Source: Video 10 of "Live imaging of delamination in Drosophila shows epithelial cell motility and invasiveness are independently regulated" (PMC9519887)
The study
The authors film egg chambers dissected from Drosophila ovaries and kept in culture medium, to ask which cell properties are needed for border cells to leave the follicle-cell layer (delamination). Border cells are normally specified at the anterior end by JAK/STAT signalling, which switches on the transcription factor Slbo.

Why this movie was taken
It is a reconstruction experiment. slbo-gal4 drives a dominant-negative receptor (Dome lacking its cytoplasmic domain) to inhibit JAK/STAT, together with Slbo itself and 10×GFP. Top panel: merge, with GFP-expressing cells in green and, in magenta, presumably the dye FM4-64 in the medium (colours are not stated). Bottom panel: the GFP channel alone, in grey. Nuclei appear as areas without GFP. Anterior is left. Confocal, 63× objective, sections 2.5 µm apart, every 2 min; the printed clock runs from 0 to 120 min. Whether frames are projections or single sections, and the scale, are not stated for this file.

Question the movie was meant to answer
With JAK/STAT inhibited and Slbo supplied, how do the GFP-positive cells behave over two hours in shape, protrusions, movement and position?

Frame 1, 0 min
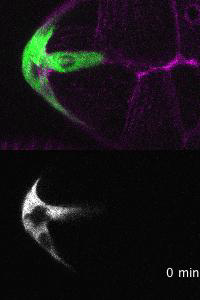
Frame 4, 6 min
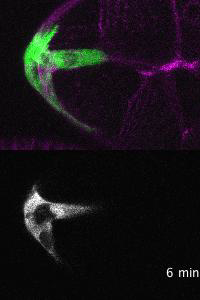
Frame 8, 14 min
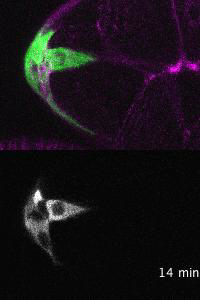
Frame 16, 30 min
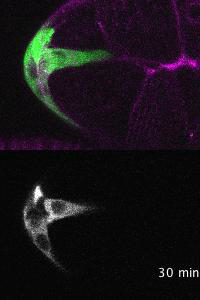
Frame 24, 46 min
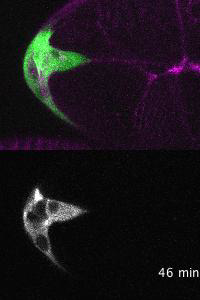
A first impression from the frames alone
One cell invades, extends and retracts repeatedly for two hours but never leaves the cap. Seen: the protrusion shortens at about 12-14 min, lengthens to a peak near 32-38 min, shortens to a wedge by 46 min, regains length from about 52 to 82 min, and collapses after 94 min. Its base always touches the GFP-positive neighbours. Established: normal border cells also extend and retract before they leave. Inference: with STAT weakened, Slbo appears to support the protrusive module, while release, net forward movement or both are missing. The extensions are tens of minutes apart, but some are weak in the GFP panel, so a regular period is not shown.

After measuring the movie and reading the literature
A cell reaches out repeatedly but stays put
In one filmed fly egg chamber, a cell given Slbo while its JAK/STAT signalling was blocked pushed a thick arm between the nurse cells, lengthened and shortened it over two hours, and never left its neighbours, which is largely what the authors already report.

First, what could not be tested: there is one cell in one chamber of this genotype, no raw stacks, no STAT reporter and no Slbo-alone movie. The cause of the failure to leave is therefore untested here.

The observation holds in the projection. Median reach is 84 px at the start, 71 at 12-24 min, 83 at 30-38, 67 at 46-52, 82 at 78-92 and 55 at the end: three retractions separated by two re-extensions. The peaks stand 12 and 16 px above their surroundings against 2 px frame-to-frame scatter, the order is the same at thresholds 40, 60 and 90, and the Dome-only control is flat (SD 1.3-1.5 px). Drift, bleaching and repeated frames do not explain it. In 61 of 61 frames the GFP forms one connected mass, so no detachment occurs.

Some measurements went against a simple reading. At threshold 120 the first phase reverses because the early tip is dim. In the single slice the two re-extensions are only 5-12 px, and at threshold 30 the control slice itself gives two false peaks. The middle cycles therefore rest on the projection. I first called the nucleus fixed. It makes no net advance, but it shifts by up to 8 px and follows the tip weakly (Spearman 0.66; 0.14 px per px). Some force may reach the cell body, which weakens a strict claim that forward movement is absent.

Comparison movies fit the general idea. Dome alone gives no protrusion, slbo mutants form a round cluster without one, E-cad gives a thin persistent extension, and the wild-type cluster follows its extension and detaches. Slbo plausibly supplies a retractable protrusion while motility, release or anchorage is missing. Reach may contribute, since the tip stays well short of the bright nurse-cell junction; but the E-cad extension nears its junction and still stays attached. Excess Slbo is an unlikely block. Culture decline may affect only the last collapse.

The paper reports the substance. It calls Slbo extensions thicker and retractable and says delamination fails. Figure 5B shows this very chamber extended and retracted, and Figure 5C-E plots low motility with wild-type-like extensions over several chambers. Figures 2, 3 and S4 hold controls, not this trace. Protrusion without detachment is also known after Misshapen depletion. What remains unprinted is the two-hour trace, the two re-extensions and the nuclear track, from one cell. This is real, but already reported, and no rhythm can be claimed.

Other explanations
1) Focus or projection change. For: weak, threshold-dependent cycles in the slice. Against: projected lengths agree at thresholds 40-90, the control projection is flat, and the final collapse is in both panels. About 5% for the whole result, 20% for the mid-movie cycles. 2) Culture decline behind the final collapse. For: magenta spatial contrast falls from 19-24 to 10.5 and bright spots are seen in the cell from about 78 min. Against: the fading is gradual, the collapse takes about 10 min, the Dome-only movie also fades while its cells hold shape, and oocyte length rises from 52 to over 76 µm. About 20%, for the last retraction only. 3) Too little reach to find an anchor. For: the tip peaks near x=111 px, well short of the bright nurse-cell junction at about 172-186 px; the wild-type tip gets there as the cluster leaves. Against: the E-cad extension nears its junction and stays attached. About 30% as a contributor. 4) Excess Slbo blocks departure. Against: UAS-slbo in wild-type background, about 10.5-fold more mRNA, disrupts migration only minimally (PMC7589894). About 7%; no Slbo-alone movie.

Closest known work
PMC9519887 (opened, the source): nearest; same chamber and same conclusion; left over are the two-hour trace, two re-extensions and the nuclear track. PMC6718686 (passages read): Misshapen-depleted border cells extend prominent protrusions yet stay attached; same protrusion without release, but different gene, formed clusters, multiple protrusions. PMC8547955 (passages read): fascin loss delays delamination and mislocalises protrusions. PMC7589894 (passages read): extra Slbo does not rescue GAGA mutants, so Slbo is not enough there either; fixed samples. PMC7401978 (passages read): STAT, Apt and Slbo model, no protrusion dynamics.

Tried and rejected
Stage drift, bleaching (green background rises) and repeated frames rejected. My first report called the nucleus fixed; the added test shows small motion correlated with the tip, so this is narrowed. The first nucleus tracker jumped to the cap and was replaced. Slice-based cycle detection gave false peaks in the control at threshold 30 and is not used as independent proof. Tip tracking in Video 9 is noisy: its projection gives several peaks and projection/slice r is 0.18, so 'no retraction' there rests on sampled frames and the authors' statement. My earlier phrase that the Video 6 extension comes and goes is withdrawn: its slice trace mainly shows growth, then a plateau of about 57-69 px. Periodicity is untestable. Only open PubMed Central papers were searchable.

